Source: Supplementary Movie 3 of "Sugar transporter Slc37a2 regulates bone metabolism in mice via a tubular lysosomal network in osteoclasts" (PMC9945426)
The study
The authors isolate secretory lysosomes from osteoclasts, the multinucleated cells that digest bone, pick out Slc37a2 from their proteins, and study where it sits in living cells and what happens in mice lacking it.

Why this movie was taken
It is part of the basic description of tagged Slc37a2 in live cells. A mouse bone marrow monocyte (BMM)-derived osteoclast on glass is filmed by confocal microscopy, with no drug treatment mentioned. Green is emGFP-Slc37a2, magenta is LysoTracker (a dye that collects in acidic compartments), blue is nuclei. Left: whole osteoclast, with labelled BMMs and a pre-osteoclast nearby. Right: magnified view of the boxed edge; the yellow dashed line marks the plasma membrane and red arrows mark sites the authors point out. Frames are 3.9 s apart; total duration is not stated. Scale bars 10 µm in both panels.

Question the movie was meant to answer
What do the Slc37a2-labelled structures look like, how do they behave over time, and how do they relate to the LysoTracker signal and the cell edge?

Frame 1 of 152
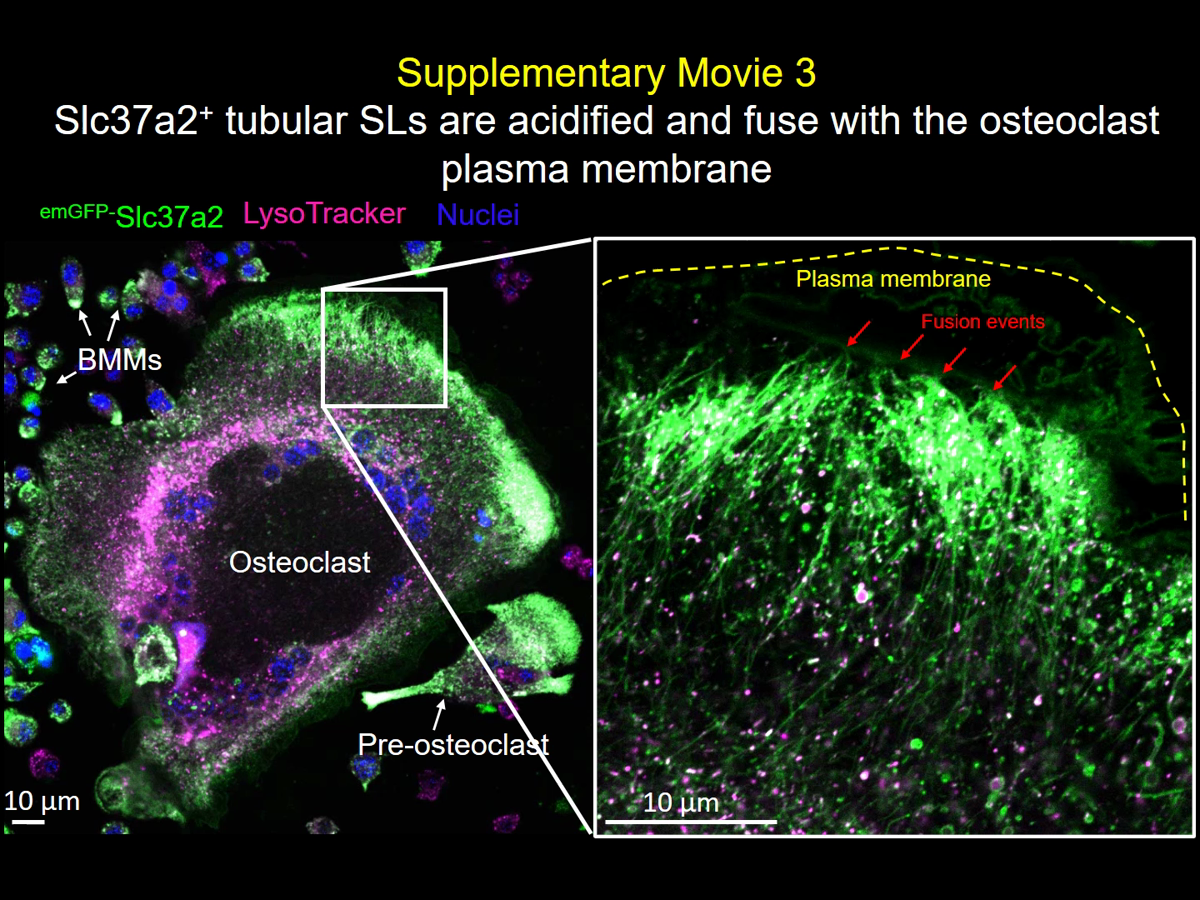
An osteoclast forms when bone marrow monocytes (BMMs) fuse, and this one has many nuclei around a dark central area, with BMMs and a pre-osteoclast nearby. On bone, secretory lysosomes travel to the resorbing surface, where their fusion releases acid hydrolases such as cathepsin K and adds acid-pumping proteins to the ruffled border (PMC11335558). This cell sits on glass, so it shows the trafficking machinery without bone to digest. emGFP-Slc37a2 marks the organelle membrane and LysoTracker its acidic lumen; the movie asks whether they belong to the same compartments and whether those reach the surface.

The cell is already polarised. LysoTracker-rich organelles crowd around the nuclei, whereas Slc37a2 is concentrated toward the periphery, in long, thin, largely radial tubules, probably on microtubule tracks (not labelled here), that merge into two dense masses. Round vesicles lie among them, some with Slc37a2 rims. LysoTracker overlaps Slc37a2 in bright spots but is faint along many tubules. In another osteoclast of this study the dye fills such tubules well, so these may be less acidic, though staining or display could differ.

The arrowed tips end about 5 to 7 µm inside the drawn outline. There they meet a faint Slc37a2-lined border with a dark zone beyond it, and a fine tubule runs right up to that border at the first site. The border may be surface membrane in this plane, so contact is plausible, but a still frame cannot show fusion.

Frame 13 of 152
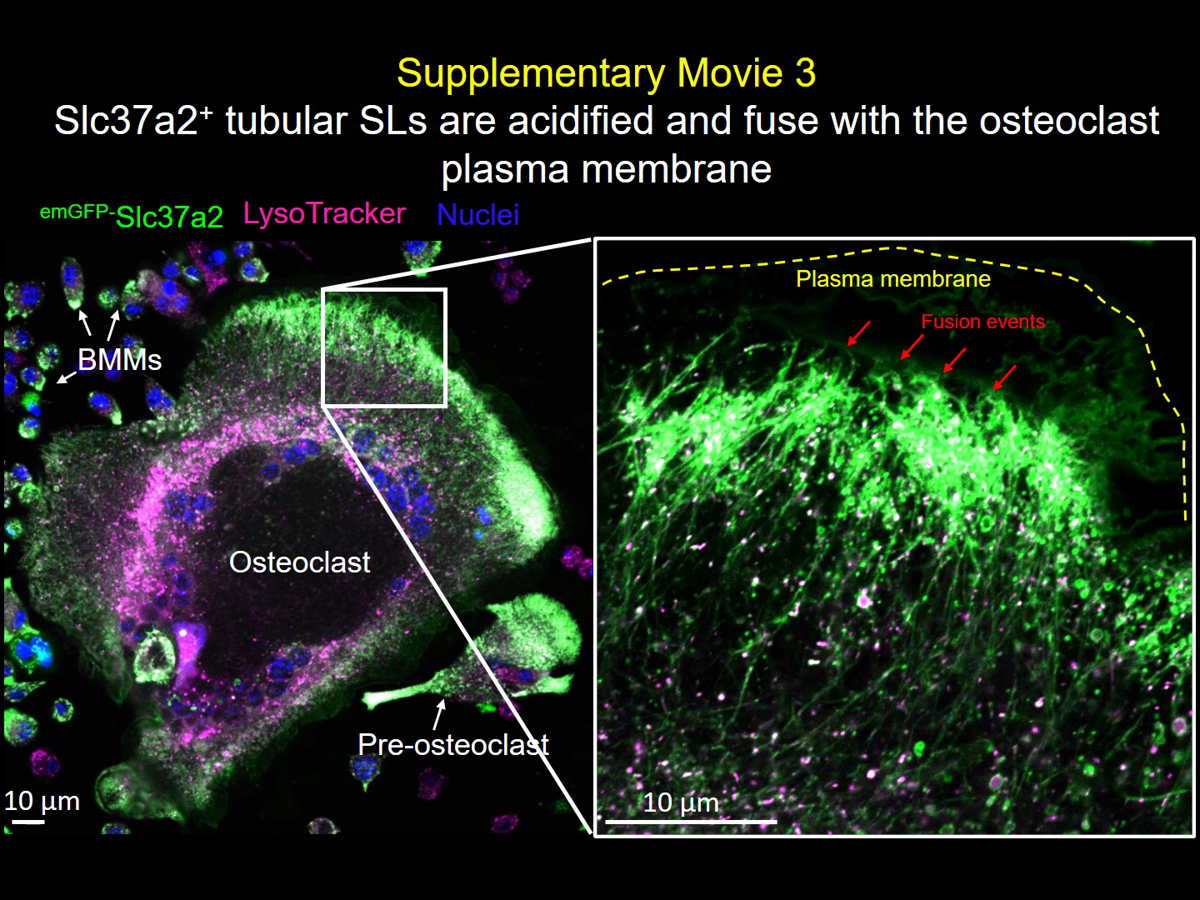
The osteoclast keeps remodelling its peripheral Slc37a2 network while at least one tubule stays attached, or closely apposed, to the cell margin. Over about 16 s, individual tubules shift and regroup within the two dense masses. At the first arrowed site the neighbouring bundle thins, but one fine tubule still ends on the faint Slc37a2-lined border while its shaft bows sideways. A tip that holds its place while the shaft bends is probably anchored, as in docking or a narrow fusion neck. In other cells, kinesin motors pull tubules out of lysosomes (PMC10203878), and a similar pull along microtubules could bring tips here; neither motors nor microtubules are labelled.

Small LysoTracker spots change position between the tubules, but the large acidic vesicle with an Slc37a2 rim moves less than half a micrometre, perhaps because it is tethered or harder to haul. Faint Slc37a2 folds lie beyond the tips, consistent with some protein in surface membrane. The border shows no burst of Slc37a2 at the attached tip, and no LysoTracker discharge is seen, so contact is supported and fusion is not.

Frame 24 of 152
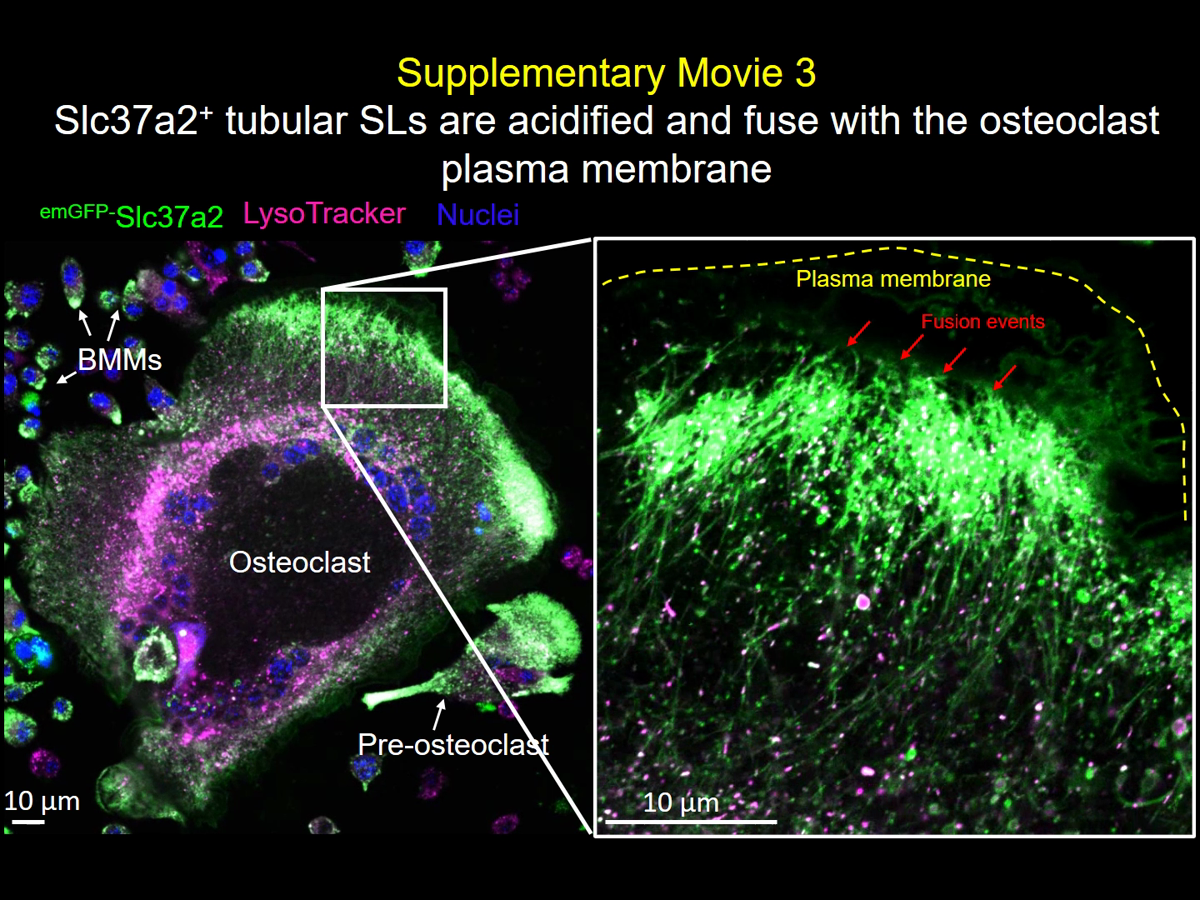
The osteoclast holds a tubule at its margin while the network behind it turns over. Over about 16 s, the two dense masses keep their place, but their fringes are redrawn. The fine tubule at the first arrowed site still reaches up to the faint border and bows into an arc, so its contact has now lasted about 30 s. Some LysoTracker signal shows along it late on, so this tubule probably holds acid. That persistence suggests a tethered or docked tip more than brief probing, although overlap in depth could look the same. Past the last arrow, a small Slc37a2-lined fold of the margin swells and faint signal there strengthens, probably as surface membrane folds or ruffles.

Acidic organelles differ in mobility. The large Slc37a2-rimmed vesicle and a short rod carrying both markers, deeper in the cell, stay almost fixed, while an elongated, irregular LysoTracker structure with little Slc37a2 appears in the inner cytoplasm. Acidic compartments can therefore be drawn out too, and the two markers overlap only partly. Overlapping spots persist within the dense masses, so some Slc37a2 compartments appear acidic near the edge. No arrowed tip visibly releases its contents, leaving fusion unresolved.

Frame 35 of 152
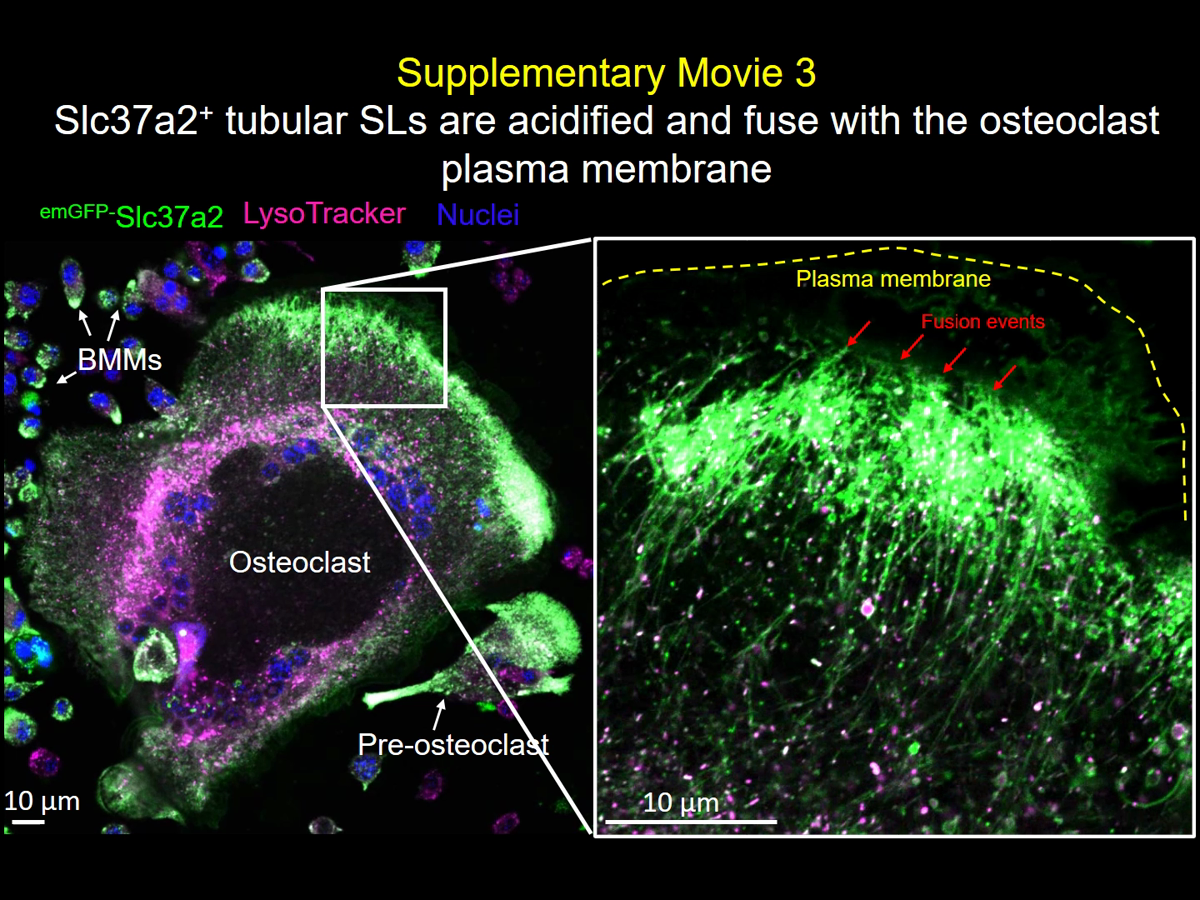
The osteoclast exchanges the tubule at its first arrowed site for another while both peripheral masses become denser. Over about 16 s, the fine tubule that had met the border shortens and parts from it, and a thicker oblique bundle reaches the same site. The border does not flare where the first tip let go, so this looks more like undocking or a very brief fusion neck than full merger of a tubule into the surface. Reuse of one site fits motors working along shared microtubule tracks, though a slight focus change could contribute. Long tubules behind the neighbouring mass stay radial, and some strands trailing inward look beaded, which could mean vesicles travelling in file or a narrow tubule swelling at intervals.

Acidic organelles also change form: the irregular LysoTracker structure noted earlier shortens within seconds, so its elongation was transient. Just behind the gap between the masses, a small acidic vesicle blurs and dims beside an Slc37a2-rimmed neighbour, then partly recovers, probably by moving through the focal plane. A rounder Slc37a2 vesicle deeper in the cell stays nearly still with little LysoTracker, so weak dye signal is not confined to thin tubules; narrow lumens alone cannot explain it.

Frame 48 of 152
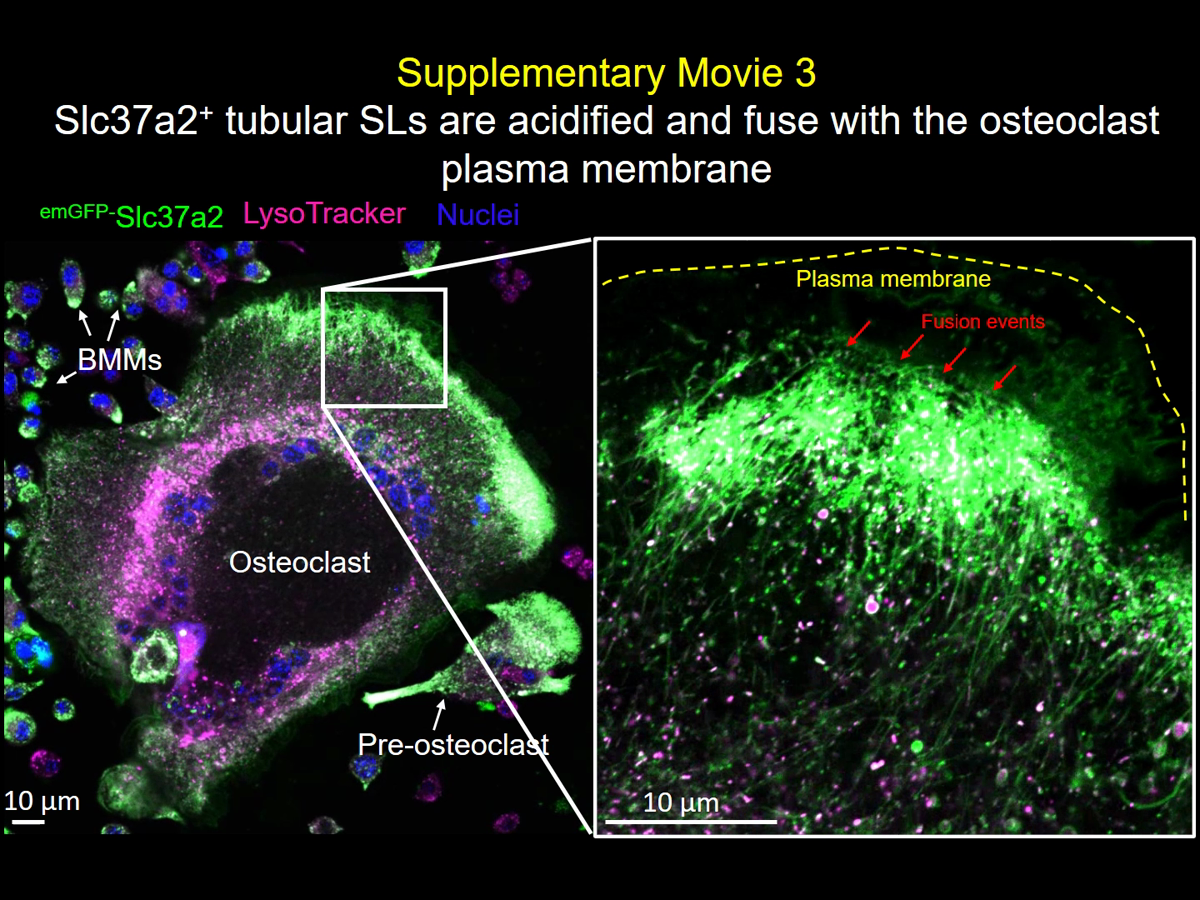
The osteoclast loosens part of its radial tubule array while faint Slc37a2 begins to spread over the dark zone beyond the second and third arrowed sites. Over about 20 s, the thick tubules trailing inward beside the gap become finer and less continuous, with small Slc37a2 puncta around their bases. Tubules may be retracting, breaking into vesicles or leaving the focal plane. Both masses persist and the gap between them keeps filling, so the periphery is not losing its Slc37a2 membrane.

The new signal beyond the tips is diffuse and grows both outward from the masses and inward from the margin past the last arrow. It could be a fold of surface membrane sliding into the plane, or Slc37a2 spreading into surface membrane after delivery; no single tip can be picked out as the source.

The small acidic vesicle behind the gap sharpens into a bright, round, LysoTracker-rich body at the same place, so it probably returned to focus, with no sign of arriving from elsewhere. The larger rimmed vesicle and the deeper rod barely move along the cell, although the rod turns, so acidic bodies can stay parked while nearby tubules are rebuilt.

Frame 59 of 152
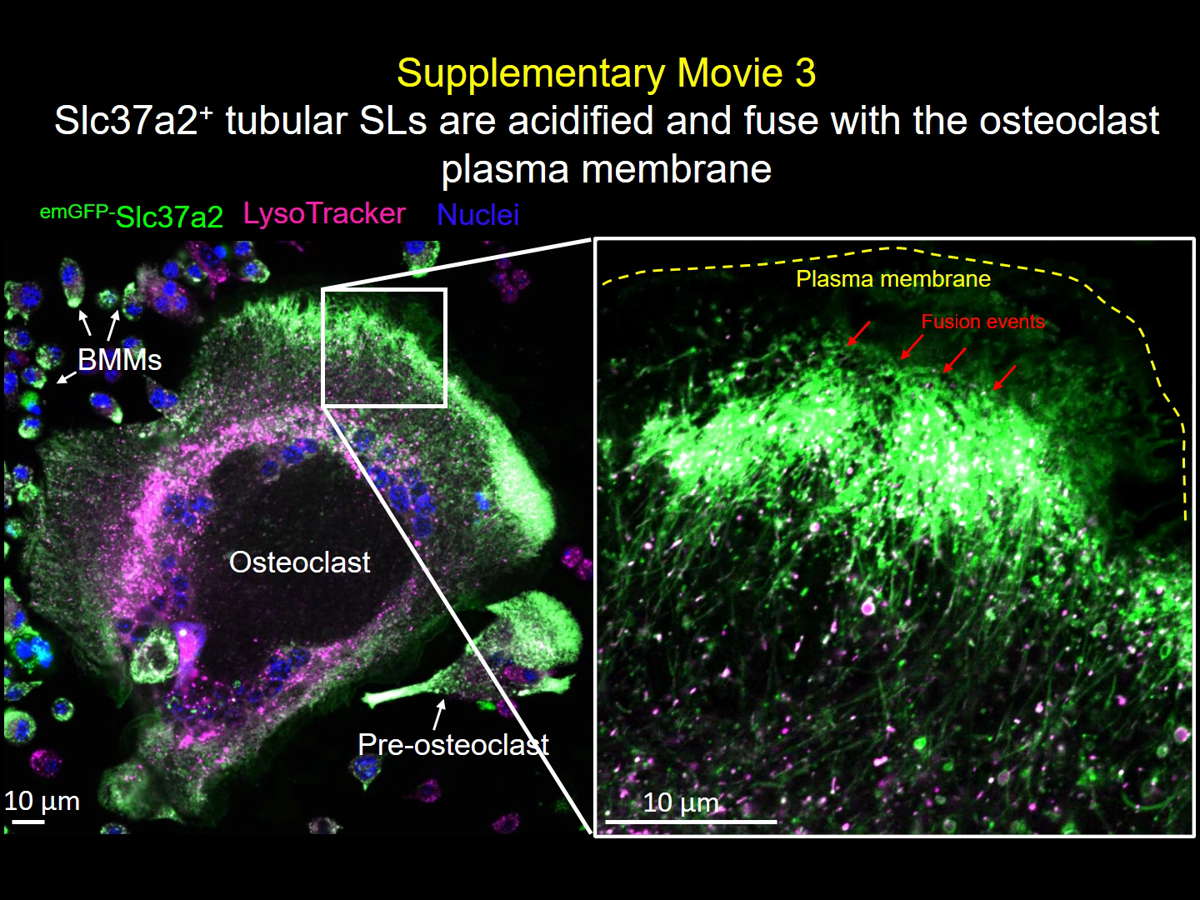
The osteoclast extends an Slc37a2-bearing veil across much of the dark zone at its margin. Over about 16 s, diffuse and finely meshed signal roughly doubles beyond the second and third arrowed sites. The tubules elsewhere stay about equally sharp, which argues against a shift of the whole focal plane. A surface fold spreading or settling into the plane could do this; fusion of Slc37a2 organelles could add protein to it, but no tip is seen emptying into the veil.

Behind the first mass some inward-trailing strands return, whereas those behind the second mass become fewer, so tubules turn over locally. Outside the first mass, the oblique tubules break up into shorter pieces and puncta.

The short rod carrying both markers, parked deep in the cell until now, turns and travels about 1 µm toward the periphery in roughly 12 s. That steady run of about 0.1 µm per second fits capture by a motor, so parking can be reversible. The small acidic vesicle behind the gap shrinks and brightens again, as when an organelle bobs through the plane. The large Slc37a2-rimmed vesicle stays put, with a small LysoTracker-positive cap on its peripheral side that could be a budding tubule or a docked neighbour.

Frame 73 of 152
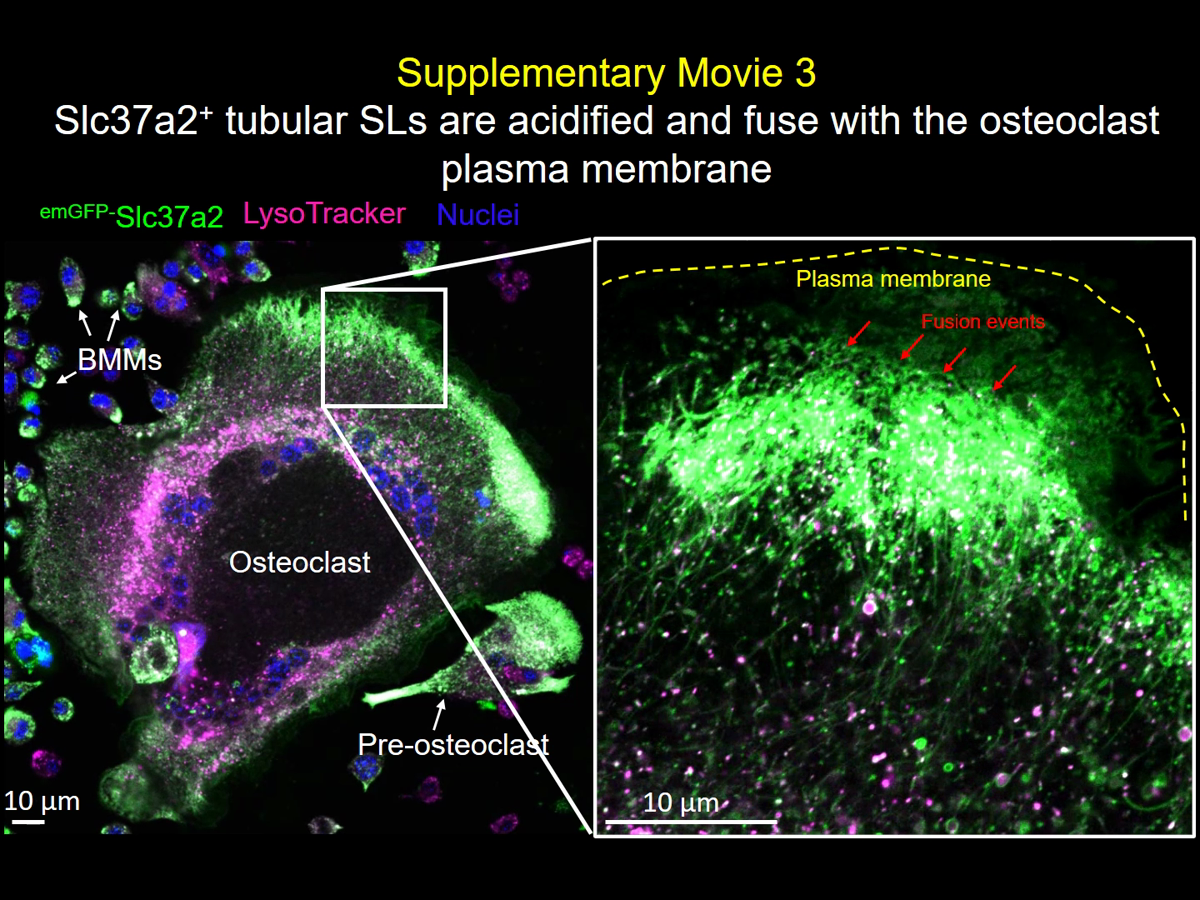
The osteoclast finishes covering the dark zone beyond the arrowed tips with a faint Slc37a2 mesh, while both peripheral masses persist. Over about 20 s, the last dark patches near the arrows almost vanish and the mesh brightens toward the outlined edge. That is what a surface fold closing over a gap, or coming down into the plane, would give. Delivery by fusing tubules could contribute, but the mesh brightens along the whole margin at once and no tip can be identified as its source.

The outer flank of the first mass grows thicker, branched tubules, which become clear midway and then remain. They may form when neighbouring tubules fuse or when motors pull one membrane along diverging microtubules; bundling below the resolution limit would look similar. Several long strands deeper in the cytoplasm fade meanwhile, though membrane passing from them to the flank was not seen.

Between the masses, Slc37a2-bearing puncta gather into a column reaching back toward the large rimmed vesicle. This may be a shared transport route or a tubule breaking up, but their direction cannot be followed. The vesicle itself stays put and LysoTracker-rich, so it does not visibly empty into this traffic.

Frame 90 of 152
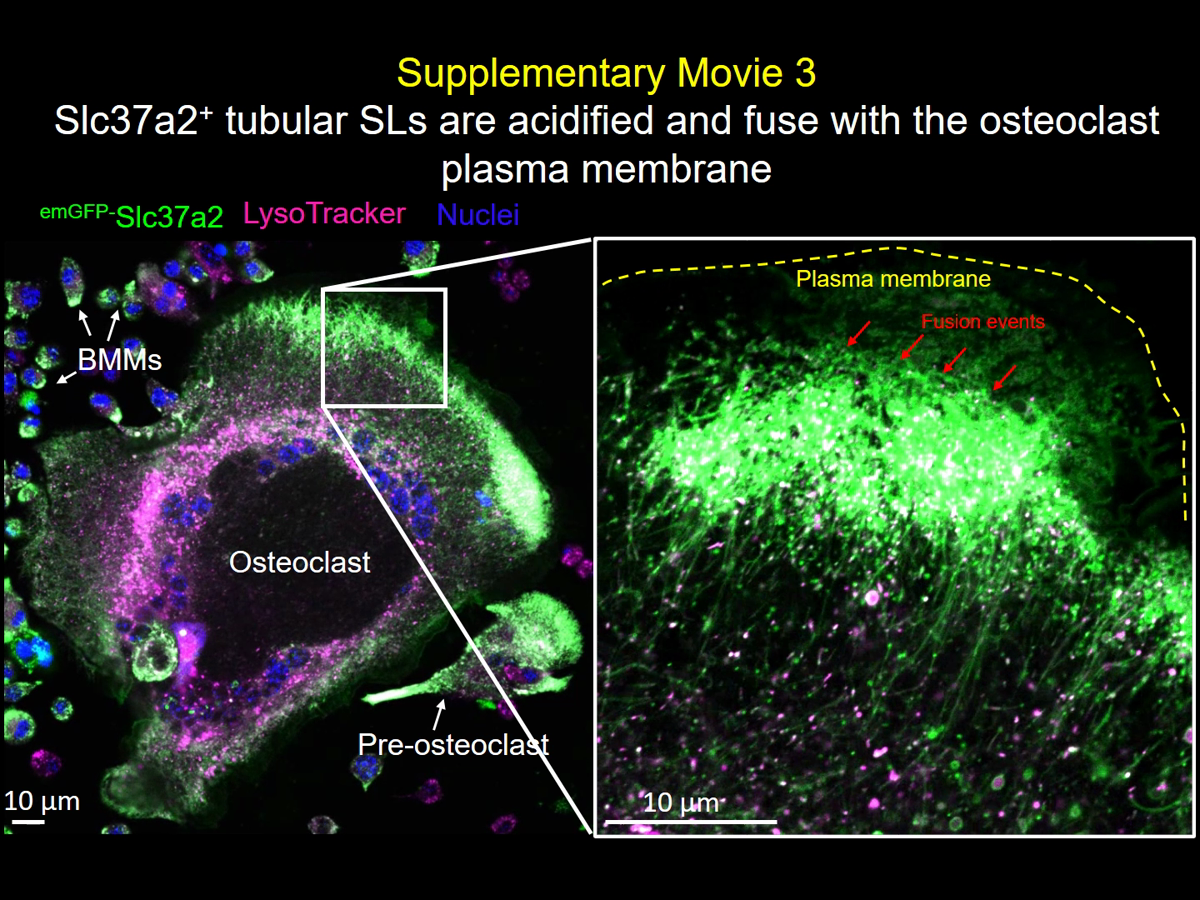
The osteoclast redraws its inward Slc37a2 tubules into long bundles while the peripheral masses stay loaded. Over about 23 s, strands behind the second mass, away from the first arrowed site, gather midway through the interval and then persist, reaching about 10 µm back into the cytoplasm. Their repeated return to similar radial paths favours lasting microtubule tracks over random stretching, though focus changes may still contribute and the direction of membrane flow cannot be read.

The thick branched tubules outside the first mass become finer, so that outward elaboration was temporary. The column of puncta between the masses loses its order as Slc37a2 membrane partly fills the gap, making it look less like a fixed transport route.

The large acidic vesicle remains LysoTracker-rich. Its peripheral cap draws out, then disappears within one or two images as the vesicle shifts about half a micrometre outward. The cap may have been reabsorbed, detached or left the plane. The faint Slc37a2 mesh beyond the tips reaches its brightest and then levels off, so the veil has stopped growing; no discharge links it to a particular tubule.

